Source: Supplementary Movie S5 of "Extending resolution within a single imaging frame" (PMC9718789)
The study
The authors present Mean-Shift Super Resolution (MSSR), an image-processing algorithm intended to sharpen fluorescence images, applied to single frames (sf-MSSR) or to image stacks (t-MSSR). They try it on many samples, including live sperm.

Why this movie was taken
It is a live-cell example of single-frame processing, used to study acrosomal exocytosis, a secretory process involving fusion between the plasma membrane and the acrosome, a vesicle in the sperm head. Sperm from CD1 mice were incubated for 60 min in capacitating medium, immobilised on concanavalin-A-coated coverslips and imaged in non-capacitating recording medium; no exocytosis inducer is stated. Magenta is FM4-64, a dye that fluoresces when bound to membranes; green is SiR-actin, which labels F-actin; overlap looks white. One small merged-colour field of a sperm cell is shown, processed by sf-MSSR; companion Movie S4 shows the head. The printed clock runs from 00:30 to 19:00 min, with time points every 30 s. Scale bar 1 µm.

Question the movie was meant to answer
How are the membrane dye and F-actin signals arranged relative to each other, and does the amount or position of either change over the recording?

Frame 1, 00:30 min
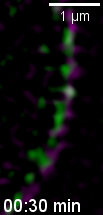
A mouse sperm carries one large secretory vesicle, the acrosome, as a cap over the front of the nucleus, with its outer membrane lying just beneath the plasma membrane. During exocytosis these two membranes fuse at many points and release the enzyme contents. In other work, F-actin builds up between them during capacitation, and its later disassembly is thought to let them meet; some capacitated mouse sperm undergo exocytosis without an added inducer. FM4-64 crosses membranes poorly, so fusion that exposes acrosomal membrane should raise its signal, while SiR-actin reports where filaments persist. The experiment can therefore ask whether the membrane signal grows and whether actin is lost or moves.

At this first time point the cell shows no clear sign of exocytosis. FM4-64 marks a single narrow, gently curving and rather weak boundary, probably the plasma membrane at the head's edge. F-actin lies beside it in discontinuous patches, mostly on one flank and offset by roughly 0.1–0.2 µm, with true overlap at only a few spots. Scattered actin puncta on that same flank suggest that it is the cytoplasmic side, making this a submembrane actin layer. Its patchiness may be partly exaggerated by MSSR, which can break continuous signal into beads.

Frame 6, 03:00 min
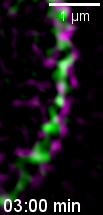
The sperm keeps its submembrane actin layer while more membrane dye appears at the head's edge and on its inner side. FM4-64 strengthens along the boundary, most sharply by 02:00, and weak strands now reach inward. The rise is uneven: at 02:00 a second dye line briefly runs inside the actin, but by 03:00 only fragments flank that side.

Actin lying between two dye-labelled borders would fit filaments between the plasma membrane and the outer acrosomal membrane, with fusion pores perhaps admitting dye to the latter. This would be an early, local sign of exocytosis at most: gradual dye uptake or a focus shift could also raise the signal, and single-frame MSSR brightness is not strictly quantitative.

F-actin shows no loss; it looks brighter and more continuous than at the start, still mainly on the inner flank, supporting the earlier reading of that side as cytoplasmic. Its patches change too much every 30 s to distinguish turnover from reconstruction noise.

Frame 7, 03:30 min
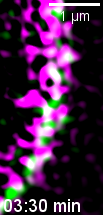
The sperm's membrane signal jumps within a single 30 s step, the first change here that could mark acrosomal exocytosis. FM4-64 rises more than threefold, spreads several hundred nanometres inward, and now centres about 0.3 µm inside the early dye line. Along most of the edge its centre passes from the outer to the inner side of F-actin. Dye also remains at the early line, so plasma membrane probably persists there while fusion pores admit dye to deeper acrosomal membrane. In other mouse sperm, loss of acrosomal contents coincides with an FM4-64 rise in the head (PMC11560130). The loops could be fenestrated membrane, though MSSR can create similar holes.

The jump is too abrupt for the gradual dye uptake suggested earlier. In the companion view of the whole cell, the hook, ventral edge and midpiece brighten in the same step, so dye entry through a damaged plasma membrane, or an imaging change, remains possible.

F-actin is not lost. SiR-actin also rises, by more than half, and overlaps dye more than before; its gaps are within reconstruction noise. No actin loss visibly preceded the dye rise.

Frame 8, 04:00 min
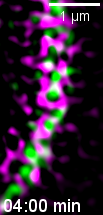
The sperm keeps its raised membrane signal, with no clear retreat. FM4-64 looks more compact along the edge, with weaker, separate fragments on the inner side, and its total falls by about 30%. Exposures of this cell taken only 30 ms apart can differ as much, and the time-averaged companion view stays level, so the change is more likely reconstruction noise than acrosomal membrane vesiculating and dispersing. The signal also stays raised along the ventral edge and midpiece in the whole-cell view, so dye entry through a damaged plasma membrane cannot yet be set aside.

F-actin is not depleted: it stands out as a row of bright puncta along the edge, some overlapping dye and several in dye-poor pockets bordered by membrane signal. This gives no support to actin loss during the dye rise and fits filaments held between the plasma membrane and a deeper, newly labelled membrane. The loops and puncta cannot be matched one to one between frames, so local actin remodelling remains a guess.

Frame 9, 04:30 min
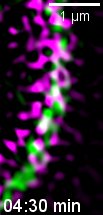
The sperm holds the membrane signal it gained at 03:30; its total is unchanged over this 30 s. FM4-64 forms loops and short branches several hundred nanometres inside the head's edge along one half of the visible stretch, and separate fragments farther along, while the outer side stays much weaker. Dye-accessible membrane beneath the surface therefore seems to persist, which fits acrosomal membrane exposed through fusion pores. The changing extent of the loops more likely reflects reconstruction noise than repeated bursts of fusion.

F-actin remains along the edge. The row of puncta now looks more like a connected strand, merging with dye mid-stretch but nearly dye-free at one end. Much of the inner dye lies deeper than the actin, as expected if filaments sit just outside the acrosomal membrane. Actin loss is still not evident, and the apparent joining of puncta is within the earlier flicker.

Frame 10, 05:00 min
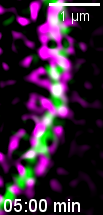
The sperm holds the raised membrane signal it gained at 03:30, with no clear new step. FM4-64 stays strong along the head's edge and the outer side remains weak, so dye-accessible membrane seems to have reached a rough plateau. This fits acrosomal membrane that stays in place after fusion pores open, but dye saturating membranes reached some other way would also level off.

The inner loops have rearranged completely: the network near one end has condensed against the edge, while new loops project inward mid-stretch. Their gaps are only about 0.15–0.2 µm wide and do not persist between frames, which weakens my earlier reading of them as fenestrated or vesiculating membrane and favours reconstruction noise.

F-actin still runs along the whole edge, alternating or merging with dye and flanked by it on both sides in places. That again fits filaments between two membranes. The formerly dye-poor actin end now has dye patches beside it, but local actin disassembly is not evident.

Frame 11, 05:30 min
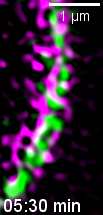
The sperm keeps its exposed-membrane signal, and its F-actin signal is now the strongest so far, so filaments are not being lost as membrane stays exposed. The rise in SiR-actin could mean new polymerisation, but probe uptake or a focus change would also give it.

The order gained at 03:30 continues. The strongest FM4-64 band lies on the inner side of the actin along the middle of the edge, roughly 0.4 µm inside the early dye line, with short dye fragments on the actin's outer side, where that line was. If the early line was plasma membrane, part of it remains and the dominant dye-accessible membrane is now deeper, as expected after acrosomal fusion, with actin between the two. A shift between the two channels could not by itself put dye on both sides of the actin.

FM4-64 thins near one end, where a broad band had been, while new loops appear toward the other; this is within the earlier flicker and does not show membrane loss or fresh fusion.

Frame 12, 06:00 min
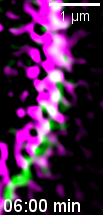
The sperm gains more dye-accessible membrane over this 30 s, so the plateau suggested at 05:00 was premature. FM4-64 brightens and thickens mainly along the half of the edge away from the actin-rich end, with connected dye reaching several hundred nanometres inward while the outer side stays weak. New fusion pores exposing more acrosomal membrane could do this. In the averaged whole-cell view the convex edge and hook brighten but the midpiece does not, which favours an acrosomal cause, although much of the midpiece signal is clipped. Dye entry by another route remains possible.

F-actin in that half is not lost but now largely coincides with dye, where before it stood partly apart. Fusion may have brought labelled membrane around the remaining filaments, though a brighter, wider dye band, or membrane above or below the actin, would also give overlap. At the opposite end, actin remains a thin, nearly dye-free strand, so the change is uneven along the edge. Mid-stretch, the main dye band inside and actin outside it continue the order present since 03:30.

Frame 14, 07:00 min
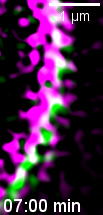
The sperm keeps the membrane signal it gained at 06:00: FM4-64 stays thick and connected along the edge through 06:30 and 07:00, so that rise was not a one-frame fluctuation. Lasting dye access fits acrosomal membrane exposed through fusion pores and remaining in place, though slow dye entry by another route would also persist.

F-actin forms a strand about 0.25 µm inside the early dye line. It overlaps the outer part of the main dye band and projects beyond it as dye-poor patches. The short dye spurs farther out lie where the early line was, so some plasma membrane probably remains outside the actin. This keeps the early reading of which side is cytoplasmic: what changed is the labelling of a deeper membrane, rather than actin crossing to the outside of the plasma membrane.

At the formerly dye-poor end, dye overlaps parts of the actin strand at both later time points, perhaps as membrane exposure spreads there. SiR-actin remains strong, so disassembly is still not evident.

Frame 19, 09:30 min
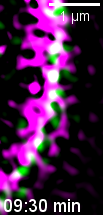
The sperm stays in its raised-membrane state for another two and a half minutes, but its F-actin begins to thin on the side facing the plasma membrane. Up to 08:00 SiR-actin on that outer flank was strong; by 09:00 and 09:30 it has fallen by roughly 40%, more than the usual flicker, while actin beside the main dye band is unchanged. Filaments nearest the plasma membrane may be disassembling, or the layer may be settling inward against the acrosomal membrane.

FM4-64 thins locally and recovers, then at 09:30 spreads inward as broad loops along the half away from the formerly dye-poor end. That resembles earlier reconstruction noise, so it is not evidence of fresh fusion. The plateau fits exposed acrosomal membrane remaining attached, but also dye saturation by another route.

Past mid-stretch, a weaker dye strand lies outside the actin at the position of the early line. Averaging neighbouring time points strengthens it, so it is probably plasma membrane rather than a reconstruction side strand. At the formerly dye-poor end, dye keeps accompanying actin.

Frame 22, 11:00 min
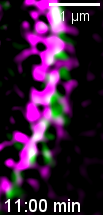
The sperm shows no new step in exocytosis. The broad FM4-64 loops of 09:30 give way over the next three time points to a narrower band with beads and short branches, so they were not a lasting burst of fusion. The band itself stays strong, easing only slightly in the time-averaged companion view, which fits exposed acrosomal membrane remaining attached; bleaching or a little membrane shedding could account for the small decline.

F-actin persists mainly as a strand overlapping the outer part of the band, but its signal is lower than around 07:30 and its outer flank stays thin. Gradual disassembly could do this, as could bleaching of the probe. Weaker dye pieces recur beyond the actin mid-stretch, at the depth of the early line, so the dye–actin–dye order expected of filaments between plasma membrane and acrosomal membrane holds. Near the formerly dye-poor end, actin lies partly in the dye band and partly about 0.2 µm outside it, perhaps as two filament populations. Dye at that end is again thin, which weakens my suggestion that membrane exposure was spreading there.

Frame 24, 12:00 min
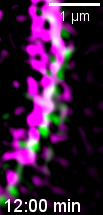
The sperm stays in its raised-membrane state, with no sign of new fusion. In the half away from the formerly dye-poor end, FM4-64 briefly looks like two roughly parallel strands about 0.3 µm apart at 12:00. A single wide band split by MSSR is the likelier cause: the strands are still bridged in places, similar splits appear between exposures 30 ms apart, and the time-averaged companion view shows one continuous band. They should not be read as the outer and inner acrosomal membranes.

The layering that does recur is dye–actin–dye: weaker dye pieces lie beyond the actin mid-stretch, at the depth of the early line, and fit plasma membrane outside filaments that border deeper acrosomal membrane.

F-actin continues mainly as a strand overlapping the outer part of the main band. Its outer flank remains well below its level at 07:30, and near the formerly dye-poor end the separate outer strand is faint at 12:00. This continues the thinning on the plasma-membrane side, although bleaching of the probe could contribute.

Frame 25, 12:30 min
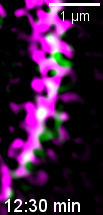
The sperm keeps its raised membrane signal, again with no new fusion step. In the half away from the formerly dye-poor end, the two FM4-64 strands of 12:00 have become a single branching band with beads on its inner side. Real membranes would not be expected to merge over 30 s along such a length, which agrees with one broad band split by MSSR.

F-actin there gathers into a short, bright patch that cuts into the band's outer flank where dye is weak, with another punctum in a dye-poor gap. Filaments could locally keep the membranes apart. The outer patch has uncertain links to weaker actin near this site at 12:00, and the averaged companion view shows actin there earlier too, so it may be a standing cluster rather than a new one. Mid-stretch, actin again lies between the main band and weaker outer dye. Near the formerly dye-poor end, the separate outer actin strand is no longer evident, while actin beside the band remains, in keeping with thinning that is strongest toward the plasma membrane.

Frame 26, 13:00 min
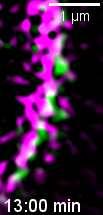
The sperm remains in its raised-membrane state, with no new step in exocytosis, but one F-actin patch seems to last. The short, bright patch on the outer flank, in the half away from the formerly dye-poor end, sits in nearly the same place 30 s later and is rounder. It is among the few patches that can plausibly be followed, so it may be a real, locally dense filament cluster rather than flicker. FM4-64 runs as a continuous band along its inner side, with only a small dye piece beyond it. This fits filaments held between plasma membrane and acrosomal membrane, perhaps where they have not fused.

Mid-stretch, actin again lies between the main band and a separate outer dye piece. Deeper in, FM4-64 beads and a few weak actin puncta flank the band; they could be vesiculated membrane, but similar fragments have come and gone before. Elsewhere the outer-flank actin stays at roughly half its level around 07:30, while actin alongside the main band is reduced much less. The loss is thus uneven across the layer rather than a general disappearance of filaments.

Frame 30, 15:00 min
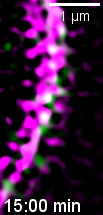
The sperm shows no new step in exocytosis, but its F-actin keeps thinning. By 14:00–15:00 the SiR-actin signal on the flank facing the plasma membrane is down to about a third to two-fifths of its level around 07:00–07:30, while actin alongside the main dye band has lost much less. Filaments may be disassembling first near the plasma membrane, with those close to the acrosomal membrane lasting longer; bleaching could lower the total but does not readily explain the uneven loss.

At 13:30 FM4-64 becomes one broad, smooth band with almost no loops or beads, and the branches are back by 14:00. SiR-actin stays sharp in the same time point and the dye speckle outside the cell also vanishes, so this is an imaging or processing change in the dye channel, neither membrane smoothing nor a change of the whole focal plane. It further weakens any reading of the loops and beads as vesiculated membrane.

F-actin keeps marking roughly the site of the bright outer patch, but it is faint by 15:00, in line with the wider thinning. Several brighter actin spots in that half overlap the dye band.

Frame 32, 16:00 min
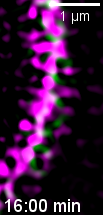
The sperm holds its raised-membrane state for another minute with no new sign of fusion, while its F-actin falls further. FM4-64 still forms a strong band with short inner branches, within the earlier swings. SiR-actin drops by about a third between 15:30 and 16:00, and for the first time the strand alongside the main dye band dims clearly as well as the outer flank. The averaged companion view shows the same decline spread over these time points, so it is more than one dim exposure. Filament disassembly after membrane exposure would fit, but bleaching of the probe could do the same.

In the half where the outer F-actin patch had faded, actin is visible again at 15:30 as a wedge between the main band and a thin, fairly continuous outer dye line. It is weaker and curved at 16:00, so this patch fluctuates around a falling level. The dye–actin–dye order again fits filaments between plasma membrane and acrosomal membrane. The outer line breaks into short pieces within 30 s, but it keeps returning at the early line's position, so it is probably continuous membrane sampled unevenly.

The bright actin spots inside the band at 15:00 and 15:30 have mostly weakened by 16:00.

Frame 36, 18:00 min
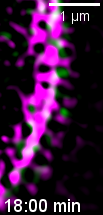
The sperm keeps its dye-accessible membrane with no lasting step in exocytosis, while its F-actin stays low. From 16:30 to 18:00 the SiR-actin signal along the edge is about 40% of its level at 06:00–08:00, with the outer flank reduced more than the strand beside the dye band. This sustained fall fits late filament disassembly. Weakly labelled parts of the midpiece and ventral edge also dim in the whole-cell view, however, so bleaching or loss of the probe is a real alternative.

At 16:30 FM4-64 becomes one broad, smooth band, as at 13:30, while SiR-actin stays sharp; this is an imaging or processing change in the dye channel. By 17:00 beads and branches return, and at 18:00 one half carries a row of gaps about 0.15–0.2 µm across. Fenestrated, fusing membrane could look like this, but different gaps appear at each time point, so reconstruction noise is likelier.

The outer dye is a diffuse haze at 16:30 and a weak strand at 17:30. Averaged over these time points it still lies at the early line, outside the actin, so plasma membrane probably remains there. The weak inner-side actin spots cannot be followed reliably, so inward movement is not shown.

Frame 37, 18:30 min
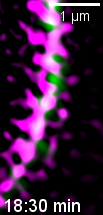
The sperm remains in its raised-membrane state, with no fresh fusion evident. The row of FM4-64 gaps seen at 18:00 has gone within 30 s, leaving a narrower band with short inward branches. Pores that widen and release membrane could open such gaps, but their disappearance along the whole row at once better fits reconstruction noise, as suspected.

F-actin looks brighter and smoother here, but this should not be read as recovery. In this one time point the SiR-actin channel has lost its fine texture along the edge and its speckle outside it, as the dye channel did at 16:30, while FM4-64 stays sharp; an imaging or processing change in the actin channel is the likely cause. The smoothing does make the overall arrangement easy to see: actin forms one continuous strand overlapping the outer part of the main dye band, with weaker extensions in dye-poor pockets on its outer flank. Separate dye pieces beyond some of those pockets lie near the early line and fit remaining plasma membrane. The apparent shift of individual puncta since 18:00 therefore gives no evidence of filament rearrangement.

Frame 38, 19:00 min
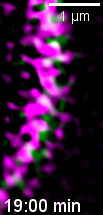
The sperm ends the recording in its raised-membrane state with F-actin reduced but still present, so exocytosis is neither clearly completed nor excluded. FM4-64 stays a strong, branching band, and new gaps near one end match those that came and went before.

F-actin breaks up again from the smooth strand of 18:30 into dim patches and thin arcs, one around a pocket about 0.3 µm wide. That strand was an imaging change, so its break-up does not show filaments disassembling within this 30 s. Most actin still overlaps or borders the outer part of the dye band, and several patches have dye pieces beyond them, near the early line.

Over 19 min, two changes last. FM4-64 rises in steps, mainly at 03:30 and 06:00, and its main band comes to lie inside the actin while a weaker outer line remains. SiR-actin rises to a peak around 05:30–08:00 and then falls to about half or less, first on the side facing the plasma membrane. This fits acrosomal membrane exposed through fusion pores, with filaments cleared afterwards rather than beforehand. Dye entry by another route, and bleaching of the actin probe, remain possible.

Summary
In a mouse sperm, the acrosome lies beneath the plasma membrane. Fusion at many points can expose its membrane to FM4-64, while F-actin between the two membranes is thought from other work to hinder their contact. At 00:30 this cell showed a weak dye line, probably plasma membrane, with patchy F-actin on its inner flank. The membrane signal strengthened by 02:00–03:00, jumped more than threefold at 03:30, and rose again at 06:00; it then stayed high to 19:00. At 03:30 most dye came to lie inside the actin, and the main band settled about 0.4 µm inside the early line, while a weaker outer line remained. F-actin did not decline before the jump: its signal rose to a peak around 05:30–08:00. It then fell to about half or less, from about 09:00 on the side facing the plasma membrane and by 16:00 along the whole layer. The cell's state fits fusion pores exposing acrosomal membrane that stays attached. Dye entry by another route is not excluded, and the loops, beads and gaps change as much between exposures 30 ms apart as over 30 s, so they cannot be read as vesicles.

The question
The movie answers this fairly well. F-actin lies about 0.1 µm inside a single dye line at 00:30. From 03:30 it sits between that line and a stronger, deeper band, whose outer part it overlaps; averaging time points makes this dye–actin–dye order clear. FM4-64 clearly increases and extends inward (00:30 versus 05:00 and 09:30), although MSSR brightness is not a strict measure of amount. F-actin rises, then declines by about half or more (07:30 versus 17:00), with its peak about 0.1 µm deeper than during 03:30–07:30 along the half toward the hook. Weakly labelled actin elsewhere in the cell also dims, so bleaching may contribute. One cell, no inducer control and no independent exocytosis marker mean that the movie cannot establish exocytosis or actin's role.

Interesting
The dye–actin order reverses in one 30 s step because a second, deeper membrane becomes labelled. The outer line stays in place, which a channel shift cannot explain. The authors identify the deeper membrane as inner acrosomal; in pig sperm this becomes the limiting membrane once the acrosome is lost (PMC8708559). Here the lingering outer line suggests incomplete shedding. Confidence is high for the new order and low for the membrane's identity; plasma-membrane and inner-acrosomal markers would test it.

The 03:30 jump also occurs at the hook, ventral edge and midpiece in the companion whole-cell view. In other mouse sperm, FM4-64 rises in the head as acrosomal contents are lost and later in the midpiece (PMC11560130), so a simultaneous rise leaves membrane damage or an imaging change possible. Acrosomal-content GFP plus a viability dye would separate these.

Actin thins after, not before, the membrane gain, and first toward the plasma membrane. Filaments may be cleared as a consequence of fusion, or the layer may collapse onto the acrosomal membrane. Confidence is moderate for the decline and low for its cause. A bleaching control, then stabilising or depolymerising actin, would test whether filaments limit fusion.

